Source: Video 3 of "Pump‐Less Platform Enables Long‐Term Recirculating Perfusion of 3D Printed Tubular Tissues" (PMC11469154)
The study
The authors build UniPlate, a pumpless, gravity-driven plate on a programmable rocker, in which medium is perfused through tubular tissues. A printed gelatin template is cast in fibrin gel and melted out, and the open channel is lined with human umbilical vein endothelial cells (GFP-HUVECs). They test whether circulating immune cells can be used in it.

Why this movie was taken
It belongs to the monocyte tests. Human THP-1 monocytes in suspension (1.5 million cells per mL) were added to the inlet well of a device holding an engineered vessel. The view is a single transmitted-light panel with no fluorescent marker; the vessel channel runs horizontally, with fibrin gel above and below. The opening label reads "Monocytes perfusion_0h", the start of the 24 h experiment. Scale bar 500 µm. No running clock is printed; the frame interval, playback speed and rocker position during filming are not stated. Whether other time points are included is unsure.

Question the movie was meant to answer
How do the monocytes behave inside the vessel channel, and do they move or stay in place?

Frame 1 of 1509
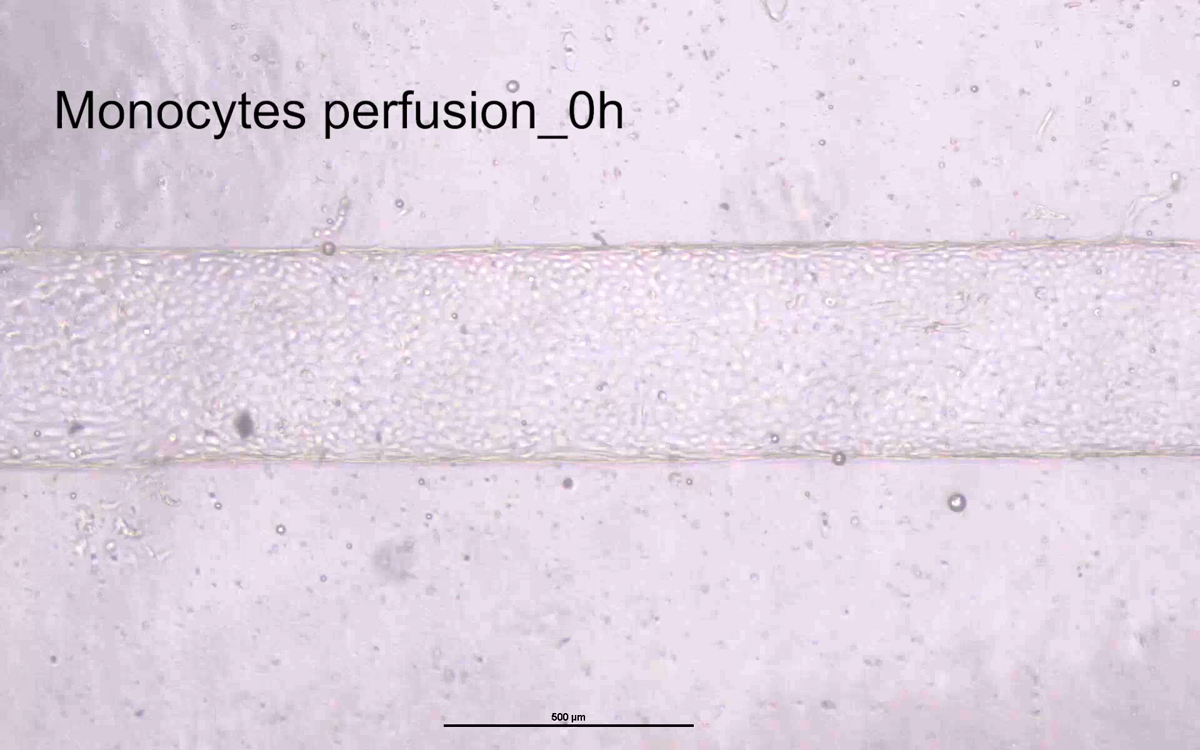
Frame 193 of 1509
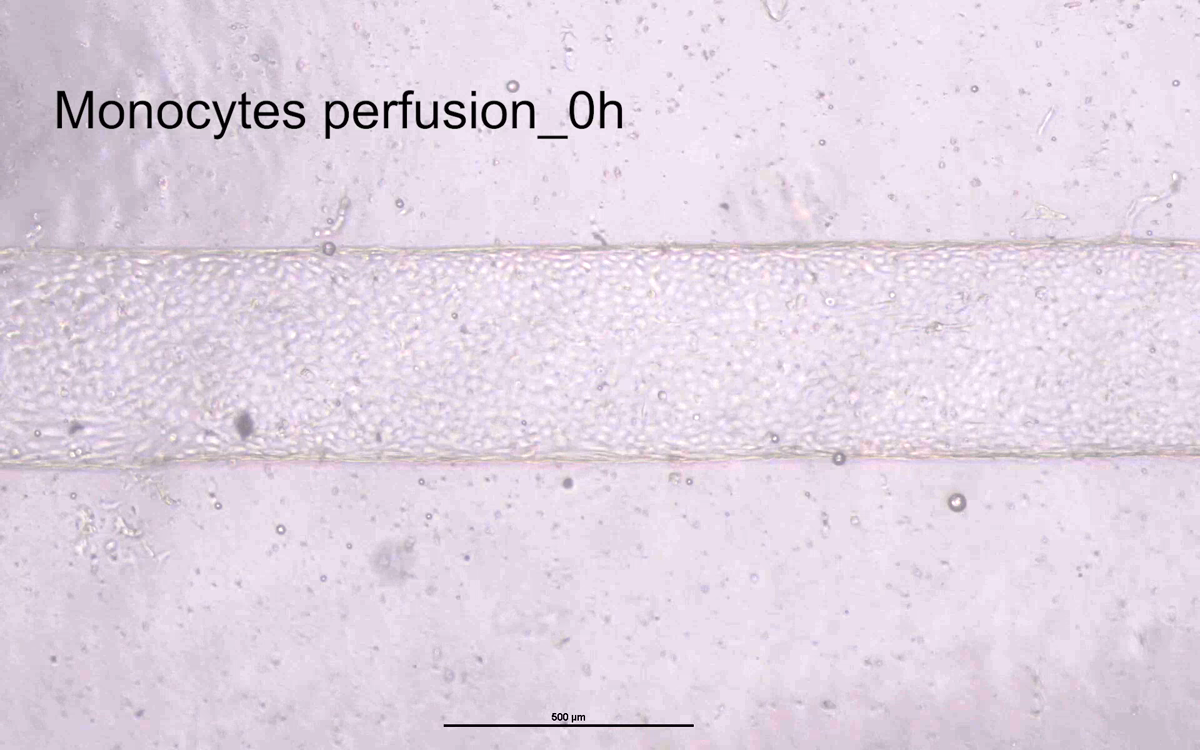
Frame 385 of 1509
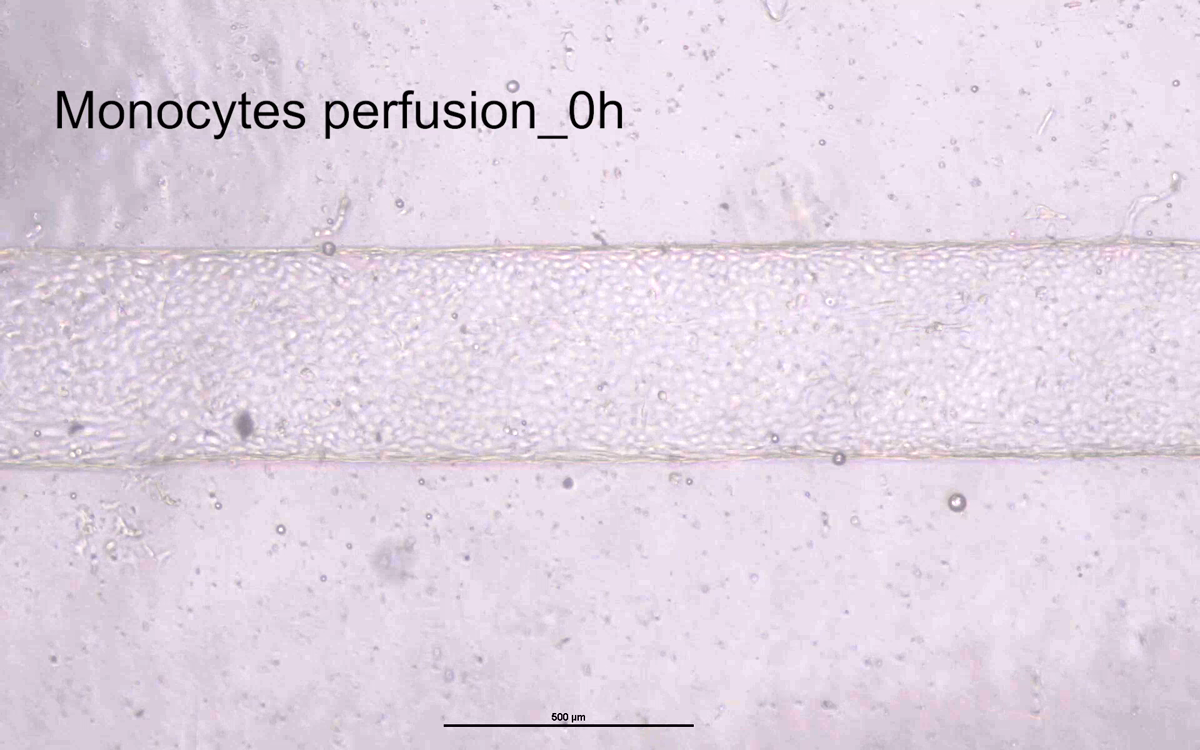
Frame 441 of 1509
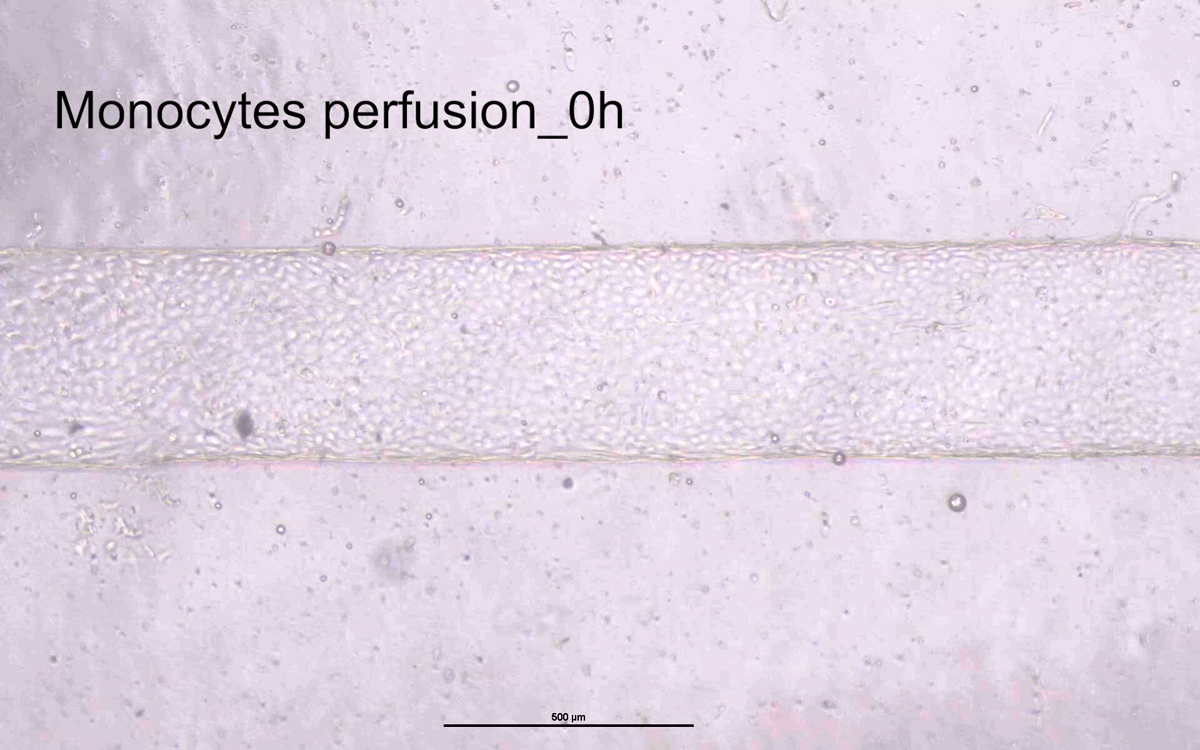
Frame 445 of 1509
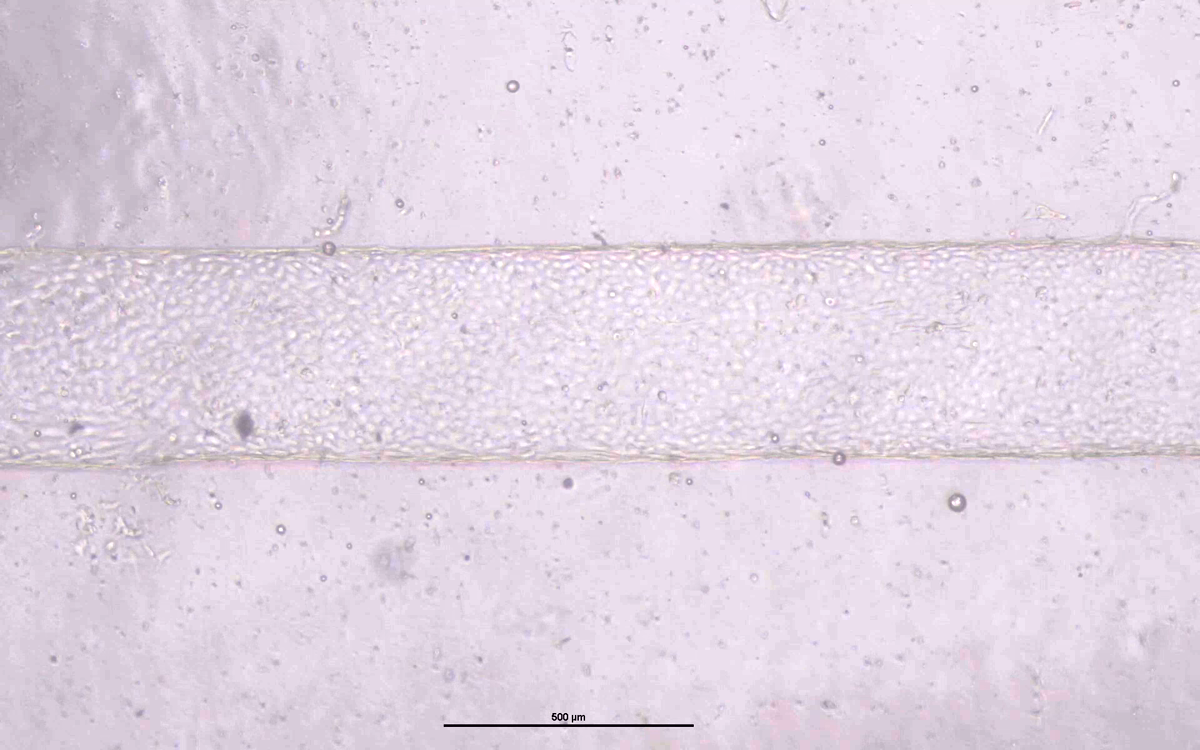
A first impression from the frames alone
The tracked monocytes seem to travel well off the endothelium, and the very slow wall-contact population is missing. Seen: midstream cells advance about 0.33-0.36 mm per frame and wall-side cells about 0.1-0.2 mm. Established: in a parabolic tube profile, a body at about 0.13/0.34 of peak speed sits near 0.79 of the radius. In a roughly 0.4 mm channel that is about 40 µm from the wall. A 13 µm cell grazing the wall should move at only about 6% of peak or less, roughly 0.02 mm per frame, and such cells over the channel floor would appear in midstream. The notes describe none. Inference: the lack of arrest may mean that few visible cells ever touch the lining, so the movie may hardly test endothelial stickiness. This qualifies the earlier reading that wall-side passage argues against capture.

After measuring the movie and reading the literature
Slow monocytes do skim the vessel's side walls
Slow monocytes said to be missing are in fact present beside the vessel's side walls, and the lack of very slow cells in mid-channel can be explained by a flat-bottomed, dome-shaped channel rather than by cells keeping away from the lining, although this vessel's depth was never measured.

What could not be tested comes first: neither the depth of this vessel nor the height of any cell can be measured from one unlabelled view, so nearness to the floor is inferred.

The claim was that tracked monocytes travel well off the endothelium and that a very slow, wall-contact population is missing. Tracking gave 245 forward tracks and none backward, with negligible drift.

The reader's numbers need correcting. Pair statistics, with reversed motion as null, put peak speed at 0.6-0.67 mm per file frame, nearly twice the reader's. Beside the side walls, 3 of 245 tracks move at 5-6% of peak, meeting the reader's relative limit; none reaches its absolute 0.02 mm per frame. In the reader's own round-pipe formula, 28 of 245 tracks come within 13 µm of the wall. Wall-skimming cells are therefore present at the sides, though few.

Part of the observation holds. In midstream, 0 of 65 tracks within 80 µm of the midline are slower than 26% of peak. Re-inserted cell patches were recovered 55-60 of 60 at 60% contrast, but only 10-14 of 60 at 30%, so ordinary cells would not have been missed but faint ones could be.

Does this mean that midstream cells keep off the floor? Only if the channel is round. Cross-sections of other vessels in the paper look half-oval. A 430 by 150 µm dome predicts 254-192 (peak 1000) across the five inner lanes for a body 10 µm above the floor, against measured minima of 263-184; a round pipe predicts about 100. Against this, both domes run 1.5-2 times too fast in the three outer lanes, where the round pipe does better, and height trades off against gap. The dome is consistent with the middle, not proved.

Video 2 shows a similar midstream layer of slow particles, which suggests that nothing specific to monocytes is needed; its side lane, however, has many very slow particles.

The conclusion that few visible cells touch the lining is thus not supported, because it rests on an underestimated peak and an assumed round tube. The opposite, that many touch it, is not shown either. Adhesion remains open: fixed spots abound, a few creep, and Fig 5b boxes static cells in some panels, but no stop-event test was run.

The paper reports moving and static cells, not speeds or heights, in what I read. The nearest opened work already uses THP-1 speed next to HUVEC as a readout. I score this low: probably ordinary channel flow, misread through geometry.

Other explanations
1. Round tube, midstream cells truly about 28-30 µm or more off floor and roof (about 20%). For: paper calls vessels tubular; a round pipe predicts outermost-lane speeds well; round-formula gap is 28-30 µm midstream. Against: published sections are not round; the same formula puts side cells at 6-13 µm; no reason for a midstream-only gap.
2. Floor-contact cells arrest at once, leaving only faster ones (about 7%). For: many fixed lumen spots, some creeping; Fig 5b marks static cells. Against: no mover was seen to stop, and particles show a similar midstream layer. A dedicated stop-event detector was not run; the block-difference map was too noisy.
3. Slow cells hidden by texture or defocus (about 6%). For: at 30-40% contrast the tracker recovers only 10-42 of 60. Against: 55-60/60 at 60% contrast; slow and fast tracks have similar contrast.
4. Flow changing with time (about 2%). Against: midstream minimum stays 223-307 px/step in all eight epochs.

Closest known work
PMC11791073 (opened at keyword passages) is the nearest: THP-1 over HUVEC in a flow chamber, with "floating speed" defined as movement adjacent to the substrate; faster floating in partial gravity went with less adhesion. Same: near-substrate THP-1 speed over HUVEC as a readout. Differs: flow chamber in parabolic flight. What remains new here is only a re-measurement of this movie, not a biological finding.
PMC6481702 (opened at passages): THP-1 on inflamed HUVEC in a 3D stenosis chip, adhesion related to simulated flow. Differs: adhesion counts after TNF.
PMC5451490 (listing only): leukocyte adhesion in a laminar chamber.
PMC11469154: source paper.

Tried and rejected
Slow shift-and-add search with reverse null: side-wall bodies only, plus one marginal hit. Injection control: blindness rejected at 60% contrast or more, not at 30-40%. Flow change over time and drift: rejected. First-to-last difference map for arrests: swamped by noise. Template matching: no spot displaced 3 px or more, but it missed at least one visible creeper. Intermediate file frames not available. Playback rate unstated, so all speeds are relative.

